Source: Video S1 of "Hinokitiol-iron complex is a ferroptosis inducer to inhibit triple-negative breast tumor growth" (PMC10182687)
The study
Hinokitiol is a natural plant compound that binds iron. Three hinokitiol molecules and one iron form a fat-soluble complex, Fe(hino)3. The authors compare hinokitiol, iron and the ready-made complex on triple-negative breast cancer cells, a type lacking hormone receptors and HER2, and ask how each affects the cells.

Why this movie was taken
It follows the form of living cells exposed to the complex, alongside separate biochemical tests. The cells are MDA-MB-231, a human triple-negative breast cancer line, in culture with 5 µM Fe(hino)3. It is a single grey-scale view with no fluorescent marker seen; the paper says only that the cells were monitored under a microscope. There is no untreated panel beside it. The printed clock runs from 0 to 17 h 35 min, and the frame count suggests about 5 min between images. The exact time of adding the compound relative to the first frame is not stated. Scale bar 200 µm.

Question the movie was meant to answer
Does the morphology of these cells change during about 18 h with the complex, and if so how and when?

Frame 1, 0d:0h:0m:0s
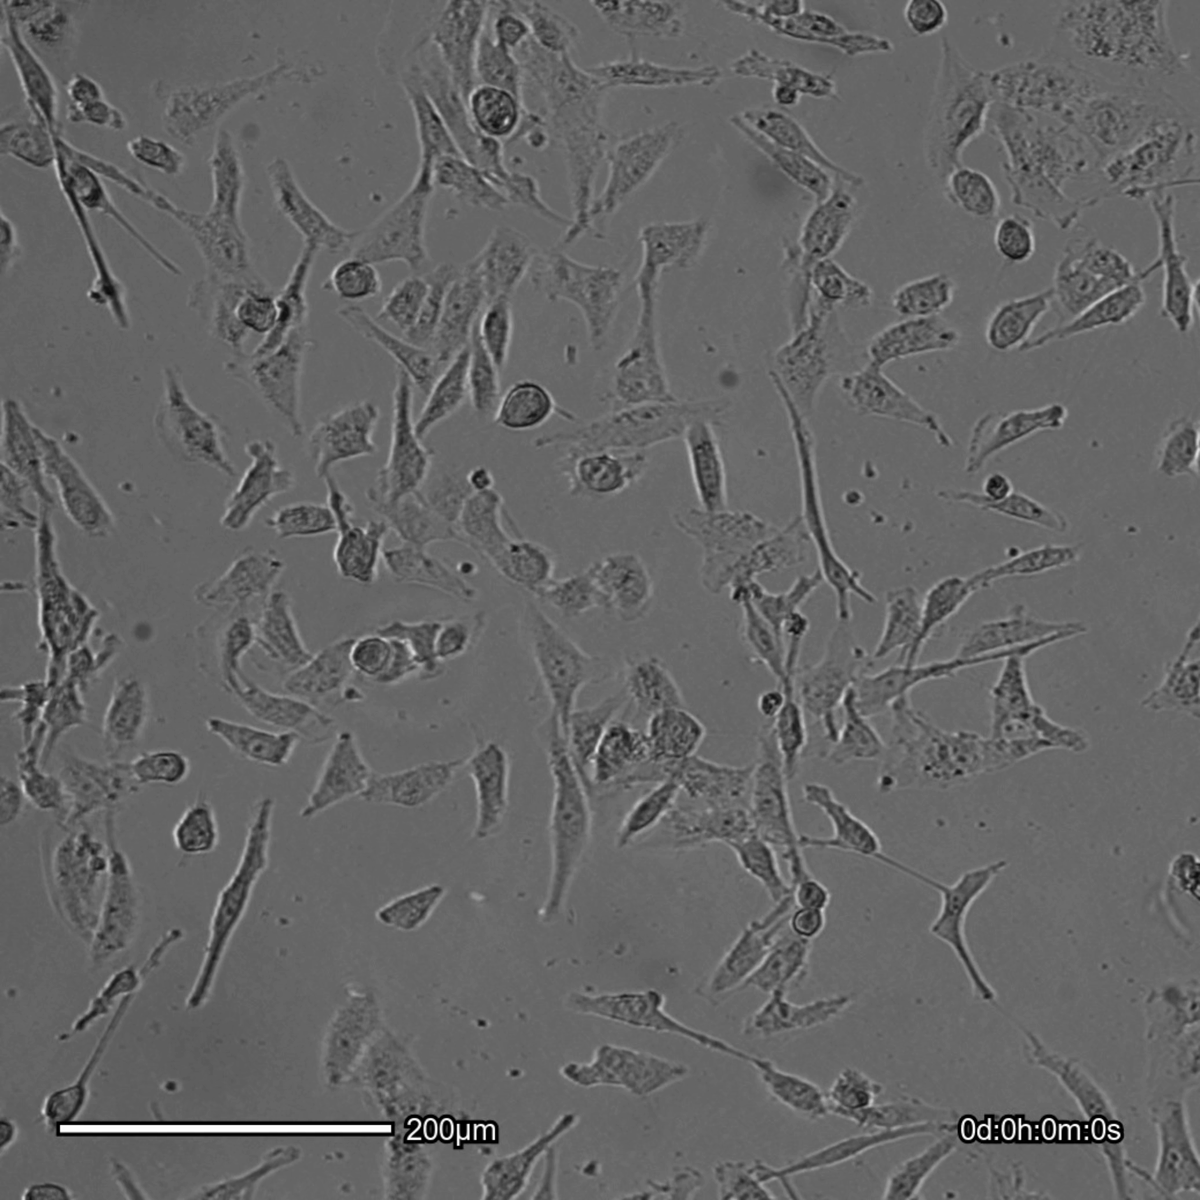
These MDA-MB-231 cells grip the dish through integrin adhesions and hold their shapes by actin tension against those anchors, while an intact plasma membrane keeps their volume in check. The line is known to be mesenchymal-like and motile, with weak cell-cell junctions, and that fits this sparse, loosely connected population of spindles, triangles and broad thin sheets, some drawn out into processes longer than 100 µm.

Such cells normally import iron through the transferrin receptor and store the excess in ferritin. Fe(hino)3, being fat-soluble, could carry iron straight across membranes and sidestep that control. Released iron that can cycle between its two oxidation states could drive lipid peroxidation and perhaps ferroptosis, but apoptosis or a non-lethal stress response is also possible. The movie tests only whether cell form changes.

At clock zero most cells are still attached and well spread, with smooth outlines and granular cytoplasm, so there is no widespread collapse or swelling. A minority are compact and rounded, some resting on or beside spread neighbours; they may be entering mitosis, weakly attached or already dying, which one image cannot resolve. This is a working baseline rather than a proven untreated state, since the time of compound addition is unknown.

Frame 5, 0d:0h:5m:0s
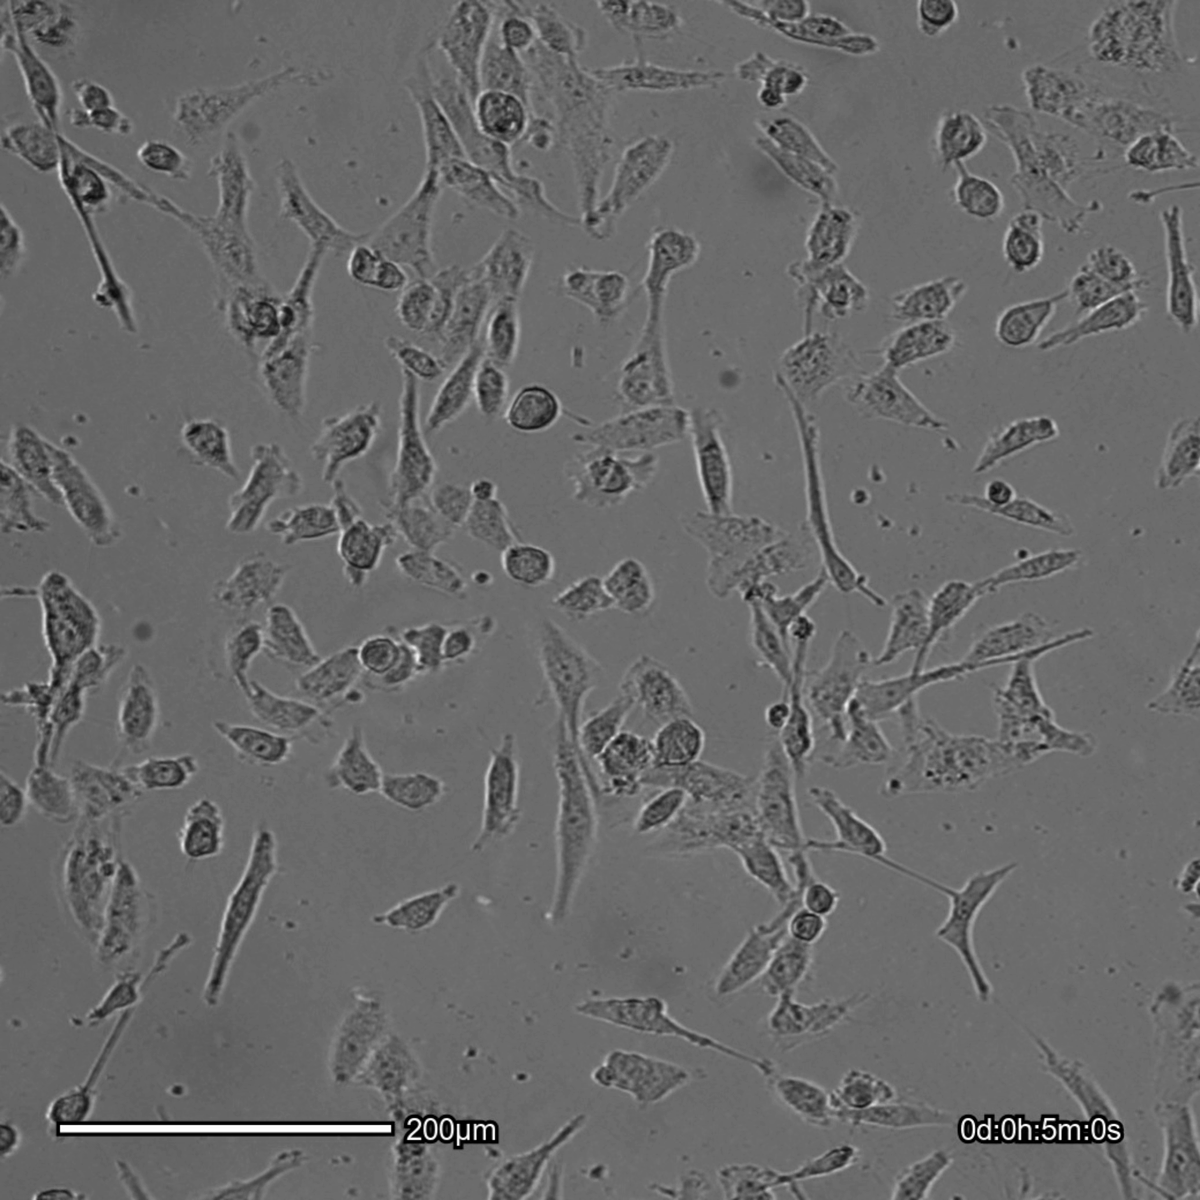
Many cells are pulling in their thin margins, so tension in the actin cortex now outweighs the grip of their adhesions. Near the centre of the culture, a flat cell has rounded up into a sharp-edged ball, a nearby spindle has shortened to an oval, and neighbours that overlapped now have bare dish between them. The retraction is uneven: the longest spindles and several broad sheets still hold their anchors, and widespread swelling or blebbing is not evident, so this looks like loss of spreading rather than lysis.

Five minutes is short for new gene expression or completed ferroptosis. Rapid myosin contraction, adhesion release or calcium signalling is more likely, perhaps set off by the complex. Cooling, a medium change or handling at the start could do the same, and no untreated panel separates these.

One round cell in the upper left is now two-lobed, consistent with late division, so some of the initially round cells were probably mitotic.

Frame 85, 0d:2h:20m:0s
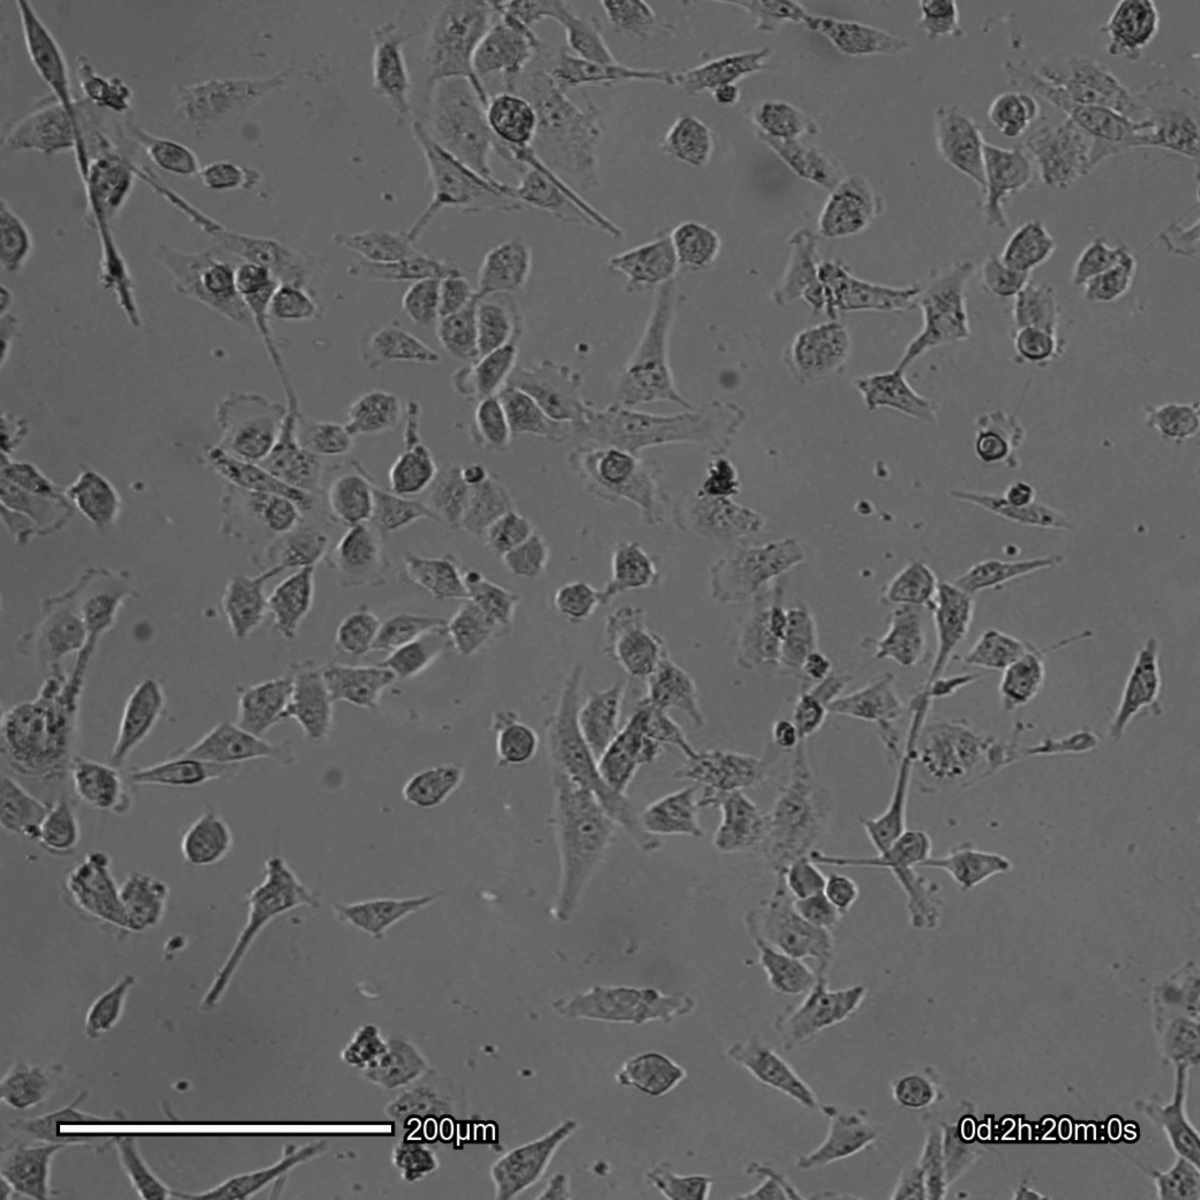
The early contraction proves largely reversible: within about 20 to 50 minutes many of the cells that drew in their margins push out broad, ruffled lamellipodia again, so actin polymerisation and new adhesions recover. A brief disturbance at the start fits this rebound better than lasting damage, although an early effect of the complex that cells compensate for is also possible.

Most cells then keep crawling, and several complete division, so spindle assembly and cytokinesis also work. Near the centre, a sharp-edged ball pinches in two by about 25 minutes, blebs briefly, and its daughters flatten. At least three other rounded cells nearby divide between about 1 and 2 hours, two of them after showing a clear metaphase plate, and their daughters start spreading.

A small minority takes another path. One central spindle collapses between 35 and 50 minutes into a dark, knobbly body and never respreads by 2h20; two attached cells near the lower edge do the same within 15 minutes each, at about 1 h and 1h15. Shrinkage and lobulation fit apoptosis better than ballooning ferroptosis, though no marker tests this. Without untreated cells, these few probable deaths could be background turnover.

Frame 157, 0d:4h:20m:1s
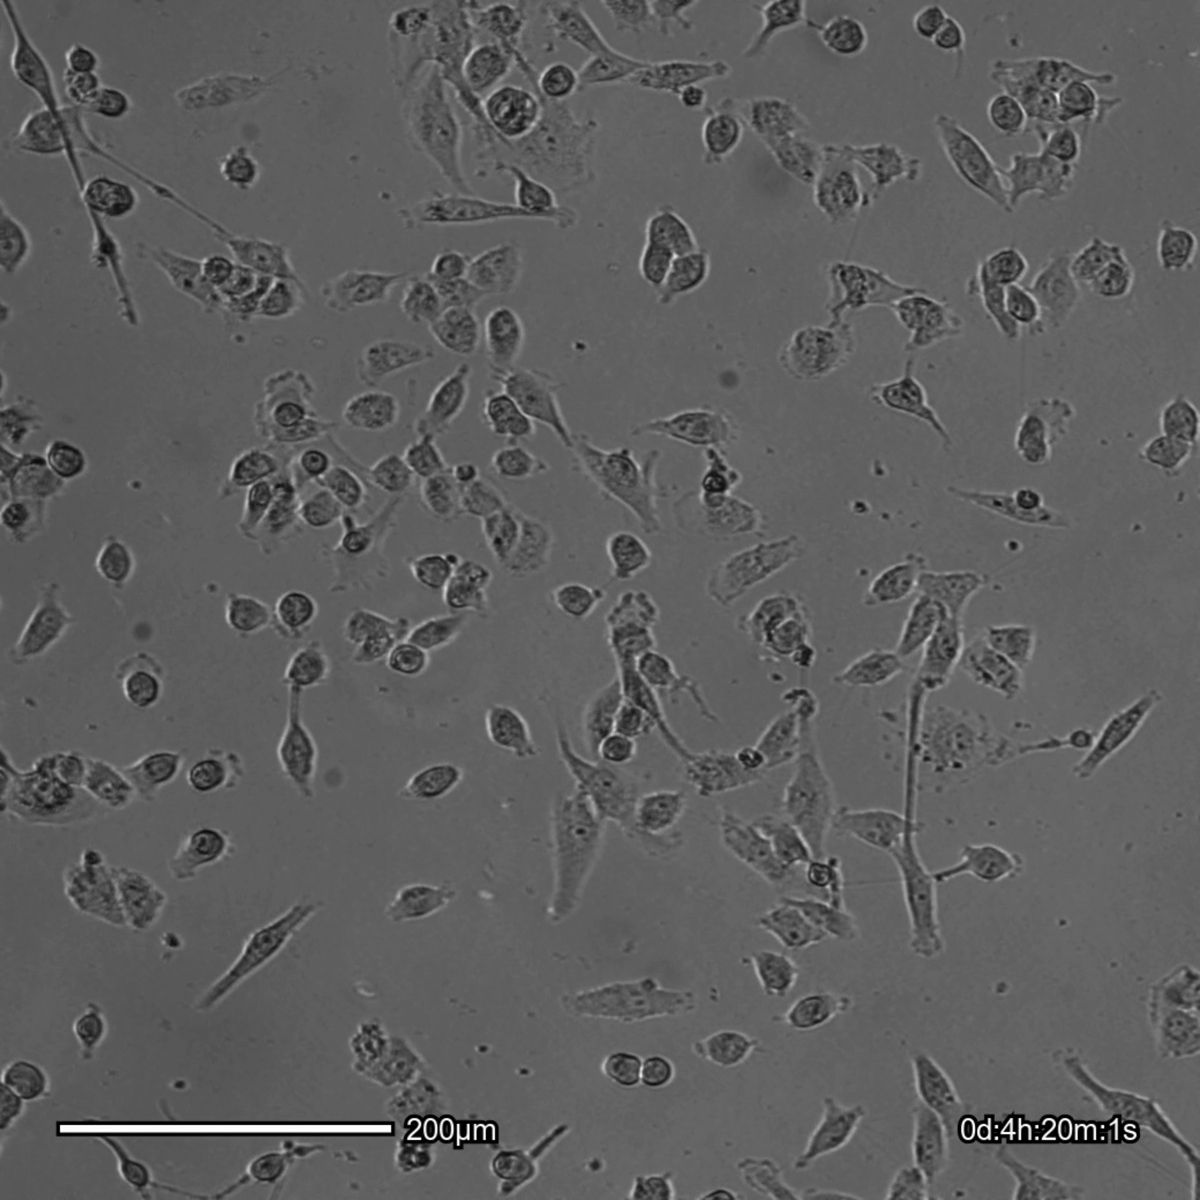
Many of these cells are now giving up spread area, so the balance between adhesion and cortical tension is shifting toward compaction over hours, this time without the quick rebound seen in the first hour. The chain of spindles on the left breaks up: two cells at its outer end shorten into ovals, mostly between about 3h20 and 4h, one keeping only a thin ruffled fringe, and a spindle at its other end holds until 4h10 and is a ball by 4h20. Nearby isolated spindles shorten too.

Mitosis does not explain most of this, because these cells compact without dividing. One cell near the lower edge does divide by about 2h50, but its daughters are still round 90 minutes later, whereas earlier daughters began flattening. Respreading may be impaired.

Cells still move, outlines stay mostly intact, and some long spindles hold on, so this is not mass lysis. Weakened adhesions or Rho-driven contraction, perhaps from iron-induced oxidative stress, are plausible; culture conditions remain an alternative.

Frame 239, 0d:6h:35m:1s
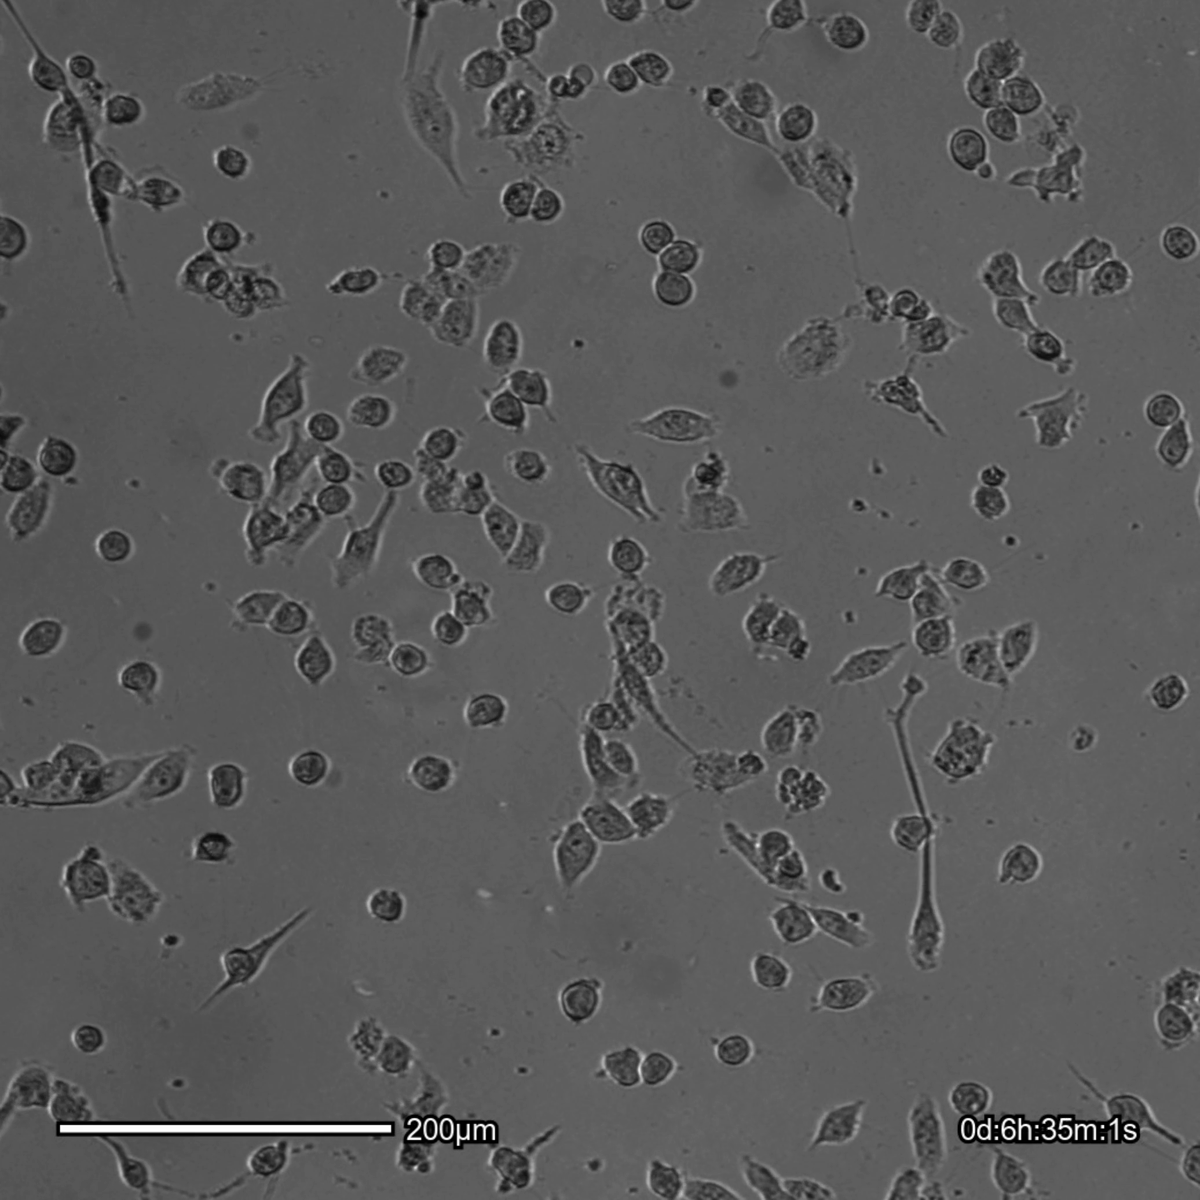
Loss of spreading is now the dominant response: these cells are releasing their anchors one by one and rounding without dividing. A broad, flat cell near the bottom is still spread at 5h55 and a ball at 6h00, and an oval in the left half rounds in the same five minutes; near the top, a long spindle recoils into a ball between 6h30 and 6h35. Such abrupt collapse after hours of holding suggests each cell crosses a threshold where cortical tension overcomes its remaining adhesions; iron-driven oxidative stress could be lowering that threshold. A lower-left spindle shows a partial version, its body rounding between two thin, still-anchored processes.

The pair born near 3h remains unspread over three hours later, strengthening the suspicion of impaired respreading. Most rounded cells keep sharp outlines without ballooning, so rounding alone does not prove death. One elongated, spread cell right of centre instead goes straight to a lobulated cluster between 5h50 and 6h10, with no smooth ball seen between, suggesting apoptosis. Cells in the left-hand clusters still extend and shift, so motility persists. Culture-wide detachment stress remains possible without a control.

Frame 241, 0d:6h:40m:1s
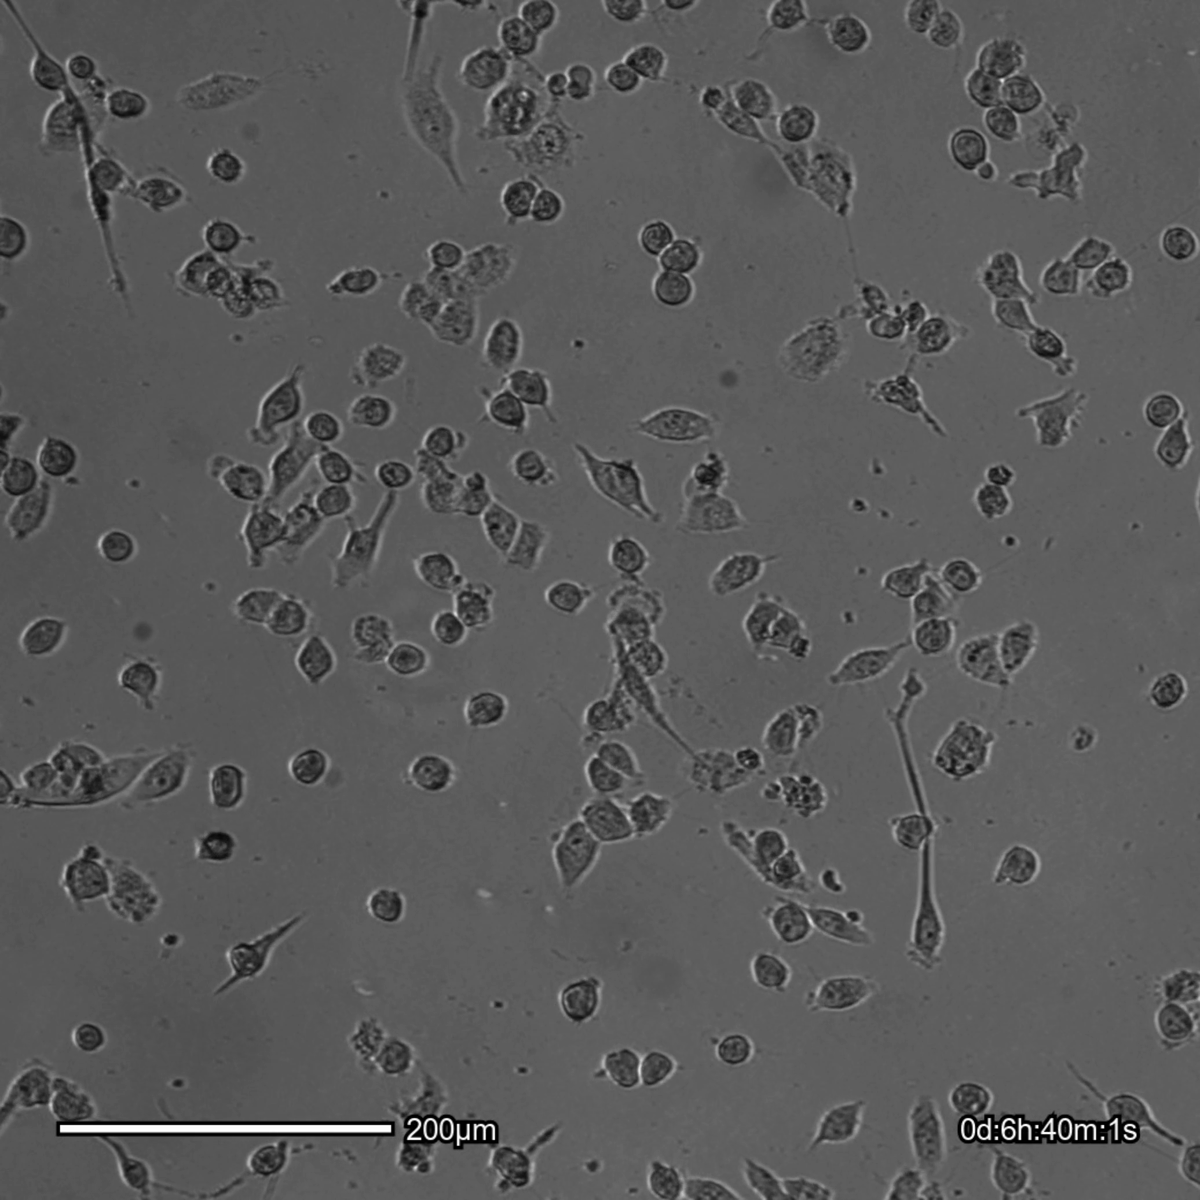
These cells continue the two processes already under way, release of anchors and fragmentation, and five minutes is short enough to show single steps. Left of the long central spindle, an elongated cell lets go at its upper end and recoils into an oval beside its neighbour, opening bare dish between it and the round cell above. Recoil this quick fits stored actomyosin tension pulling on a failing adhesion. The lower-left spindle shortens both its processes slightly, so its partial rounding is advancing.

The lobulated cell right of centre loosens further, with small round bodies now standing out from its left side. That strengthens the case for apoptotic-type blebbing and fragmentation over a swelling lysis, although without a caspase or membrane-integrity marker it remains a guess. A round cell left of centre also gains small surface knobs, which could be early blebbing or reversible cortical activity.

Most other cells barely change, including several spread spindles, so collapse remains asynchronous, cell by cell.

